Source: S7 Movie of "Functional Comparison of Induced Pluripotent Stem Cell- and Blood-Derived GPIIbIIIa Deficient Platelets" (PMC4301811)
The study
The authors made induced pluripotent stem cells from a patient with Glanzmann thrombasthenia, an inherited platelet disorder affecting the fibrinogen receptor GPIIbIIIa (integrin αIIbβ3), and from a healthy control. They compare platelets made from these stem cells with platelets taken directly from the blood of the same donors. The patient carries two different mutations in ITGA2B, which encodes the αIIb subunit.

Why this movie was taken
It belongs to a set filming control and patient platelets, from blood or from stem cells, in fibrinogen-coated wells. This one shows the patient's peripheral blood platelets in the presence of the agonists ADP and thromboxane A2. It is a single panel of label-free differential interference contrast microscopy (grey relief, no fluorescent marker), taken with a 20× objective. The first image was taken after 1 min, then one every minute; the file has 6 frames. No clock is printed. Scale bar 10 µm.

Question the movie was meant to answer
How do the patient's blood platelets behave on a fibrinogen surface when agonists are present, in attachment, shape and movement over time?

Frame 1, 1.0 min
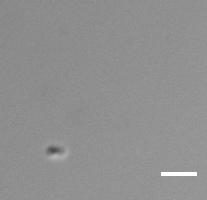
A blood platelet is an anucleate cell fragment that stops bleeding by sticking to a damaged vessel and to other platelets. Its main receptor for fibrinogen is integrin αIIbβ3, normally abundant on the surface and held in a low-affinity state. ADP, acting through P2Y1 and P2Y12, and thromboxane A2, through the TP receptor, raise calcium and activate Rap1, so talin and kindlin switch the integrin on. In healthy platelets, bound integrin then signals back to actin, and the cell puts out filopodia, fills them in with lamellipodia and flattens over the fibrinogen. This patient's two ITGA2B mutations affect αIIb, which must pair with β3 to reach the surface, so the test is whether strong agonists can still produce attachment and spreading. In Glanzmann thrombasthenia platelets generally still change shape but spread poorly (PMC1475837).

At 1 min no platelet has clearly settled on the fibrinogen. The field holds only one small, elongated body, about 5 µm long by the scale bar and slightly soft in focus, with no resolvable filopodia or thin skirt. It could be a small platelet, but control blood platelets filmed with the same scale bar are about 7-9 µm across before they spread, so a platelet fragment or debris is also possible. One frame cannot tell whether it is anchored or merely resting.

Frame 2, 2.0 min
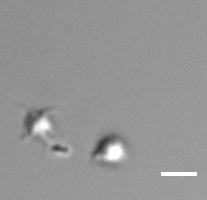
Platelets are now coming down onto the surface, and agonist signalling to actin appears intact in at least one. Two larger bodies, each about 8-9 µm across, have arrived within the minute. The one beside the small body carries several thin, filopodia-like spikes, one reaching toward or touching that body; the other is rounded with one pointed corner. ADP and thromboxane A2 can drive this shape change through calcium and Rho-family GTPases even in suspension, and Glanzmann platelets generally change shape normally (PMC1475837), so the spikes do not prove that αIIbβ3 is working. Both newcomers are softly focused while the small body is sharp, so they are probably still settling rather than anchored, and neither has a clear thin skirt. Their size does not argue against platelets: unspread healthy blood platelets in the companion control movie look as large by the same scale bar, and some are spiky too. Without a label, a leukocyte cannot be excluded.

The small body has shifted about 1.5 µm and tilted slightly without spreading. Staying so close fits weak tethering, but simple resting on the surface remains possible.

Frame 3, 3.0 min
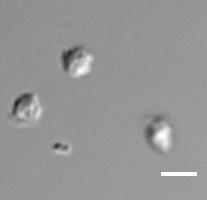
The first larger cells are settling onto the fibrinogen. Two rounded bodies, about 8 µm across, are now more sharply focused than the bodies seen a minute ago, with visible internal texture, as expected if they have reached the surface. The one nearest the small body already has a thin, low margin along one side, but neither shows the long spikes or a broad lamellipodium. The third, teardrop-shaped body is still soft, with one faint projection, so it is probably still above the surface.

None of the three lies where a larger body lay at 2 min. One-minute sampling cannot match them up: the spiky cell could have moved about 5-6 µm to become the nearest rounded one, or drifted away. Because both earlier bodies were soft in focus, their displacement more likely reflects cells still drifting down than adhesion that failed, so it does not measure αIIbβ3 function. A blurred body also hovers over the spreading cells in the healthy control. Crawling is unlikely without a spreading front.

The small body stays within about 1 µm and now looks two-lobed, while the strand toward its neighbour is gone. It may be tethered to the surface, but it has not spread.

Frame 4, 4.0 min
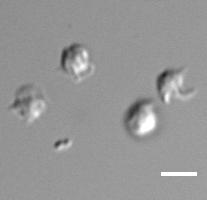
The cells that landed are holding to the fibrinogen and beginning to remodel. The upper one has moved less than 0.5 µm in a minute and extends a thin, looped veil about 2 µm beyond its thick body. Its neighbour shifts by only about 1.5 µm, loses relief and widens to roughly 11 µm with pointed edges, as expected if it is flattening. Thin protrusions like these probably come from branched actin pushing out the membrane.

A crescent-shaped cell has appeared across the field with a curved arm about 5 µm long. The smooth, softly focused body beside it is probably still settling; it could be the earlier teardrop after moving about 6-7 µm, or a new arrival.

Holding without full flattening would fit residual αIIbβ3. The alternative receptor αvβ3 is sparse on platelets, about 50 copies against more than 50,000 of αIIbβ3 (PMC1475837), and in another patient platelets with no αIIbβ3 barely adhered to fibrinogen (PMC5838801). Leukocytes, whose αMβ2 binds fibrinogen without αIIb, remain a possible but untested alternative.

The small body pivots by about 30° almost in place without spreading, consistent with a loose tether.

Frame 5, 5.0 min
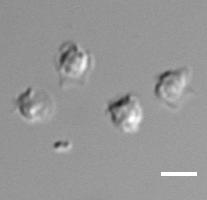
The larger cells stay attached and push out thin sheets of membrane, probably driven by Arp2/3-branched actin; whether the sheet edges grip the fibrinogen cannot be seen. The upper one holds its place and has replaced its single loop with veils on several sides, the longest reaching about 3 µm. Its neighbour has become a rounded disc about 10-11 µm across, its thick part pushed to one side of a broad, low-relief skirt. The crescent has filled into an oval with a thin margin, leaving only a faint trace of its arm, which either retracted or was overtaken by the sheet.

The smooth, blurred body appears to have shifted about 5 µm and turned angular and sharply focused, as if it has just landed.

These cells therefore make both filopodia-like and sheet-like protrusions, so their actin machinery responds even if αIIbβ3 is defective. They still keep thick central bodies, unlike healthy blood platelets in the companion movie, which are already sending out large, nearly flat sheets by its second image, although the agonist conditions and interval there are not known to me. The small body barely moves and still does not spread.

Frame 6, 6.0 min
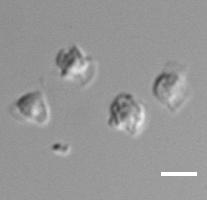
The larger cells stay anchored and keep the ground they have covered, but their thin sheets turn over instead of settling into full spreading. The upper cell has lost the veil below it and the loop at its top, while its side veil has broadened into a curved fan about 2-3 µm deep; its footprint is about 110 µm², up from about 75 µm² at 3 min. The far edge of its neighbour's skirt has pulled back by almost 2 µm, but a margin has grown on the opposite side, so the cell becomes triangular, with a faint thread, without a clear loss of area. Actin-driven protrusion and retraction are probably competing.

The recently landed cell has moved less than 1 µm and become rounder and deeply folded, while the fourth extends a faint sheet from a new side.

In healthy platelets, engaged αIIbβ3 usually stabilises spreading, and control blood platelets in the companion movie flatten until only low edges remain. These cells keep thick, folded bodies, so they attach and spread only partly. Weak or scarce αIIbβ3 would explain this, although the movie cannot measure the receptor and a leukocyte identity is not ruled out. The small body remains compact and two-lobed, shifting less than 1 µm; because it may not be an intact platelet, its failure to spread says little about αIIbβ3.

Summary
In healthy platelets, ADP and thromboxane A2 switch on αIIbβ3. The integrin then grips fibrinogen and signals to actin, so the cell flattens. This patient's ITGA2B mutations should weaken that grip while sparing the agonist receptors.

The field held one small body, about 5 µm long, at 1 min. Over six minutes it pivoted and became two-lobed, wandered up to about 3 µm from its start and never spread. Two larger, softly focused bodies were present at 2 min, one spiky. Neither lay in the same place at 3 min, probably because they were still settling.

Larger cells then landed in turn: two by 3 min, a third by 4 min and a fourth by 5 min. Once sharply focused, each stayed within about 1.5 µm per minute and most pushed out thin, probably actin-driven sheets. The upper cell's footprint grew from about 75 to 110 µm² between 3 and 6 min. By 6 min some veils had withdrawn while others grew, and no cell had flattened fully.

The larger cells are probably the patient's platelets: unspread control blood platelets look the same size by the same scale bar. No label confirms this.

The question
The movie answers this partly. Attachment occurs: four larger cells hold their places after landing. Their shape changes from rounded or spiky to thick bodies with transient veils and skirts. Movement is mostly drift before landing, then edge ruffling, with no clear crawling.

Spreading is limited. In the companion control movie, blood platelets extend large sheets by the second image and later flatten until only low edges remain; here the bodies stay thick and folded. This fits weak αIIbβ3, as expected in Glanzmann thrombasthenia, where shape change is kept but spreading is defective (PMC1475837). Timing and agonists in that control are not known to me, and a handful of cells without a no-agonist movie cannot show how much is due to the mutations or the agonists.

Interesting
1. The larger cells hold on although αIIb is mutated. In another patient, platelets with no αIIbβ3 barely adhered to fibrinogen under static conditions (PMC5838801), so some residual αIIbβ3 is a plausible guess. Sparse αvβ3, or αMβ2 if the cells are leukocytes, are alternatives. The attachment is clear, its receptor is not. CD42b, CD45 and DNA labels would identify the cells; blocking αIIbβ3, αvβ3 or αMβ2 would test the grip.

2. Their sheets turn over within a minute (5-6 min) while the measured footprints are kept or grow. This could mean protrusion with too little adhesion to stabilise each edge. A stem-cell-derived platelet of the same patient also reshapes its edges while staying put in a companion movie. Faster imaging with surface-contact (interference reflection) microscopy would show whether the edges touch down.

3. The small body is smaller than the unspread control platelets and looks two-lobed from about 3 min. It could be a small or barbell-shaped platelet, two touching fragments, or debris. A thin strand from the spiky cell reached toward or touched it at 2 min and was gone at 3 min. I am confident of the strand but not of contact or identity. CD42b and tubulin labels at higher magnification would separate these.

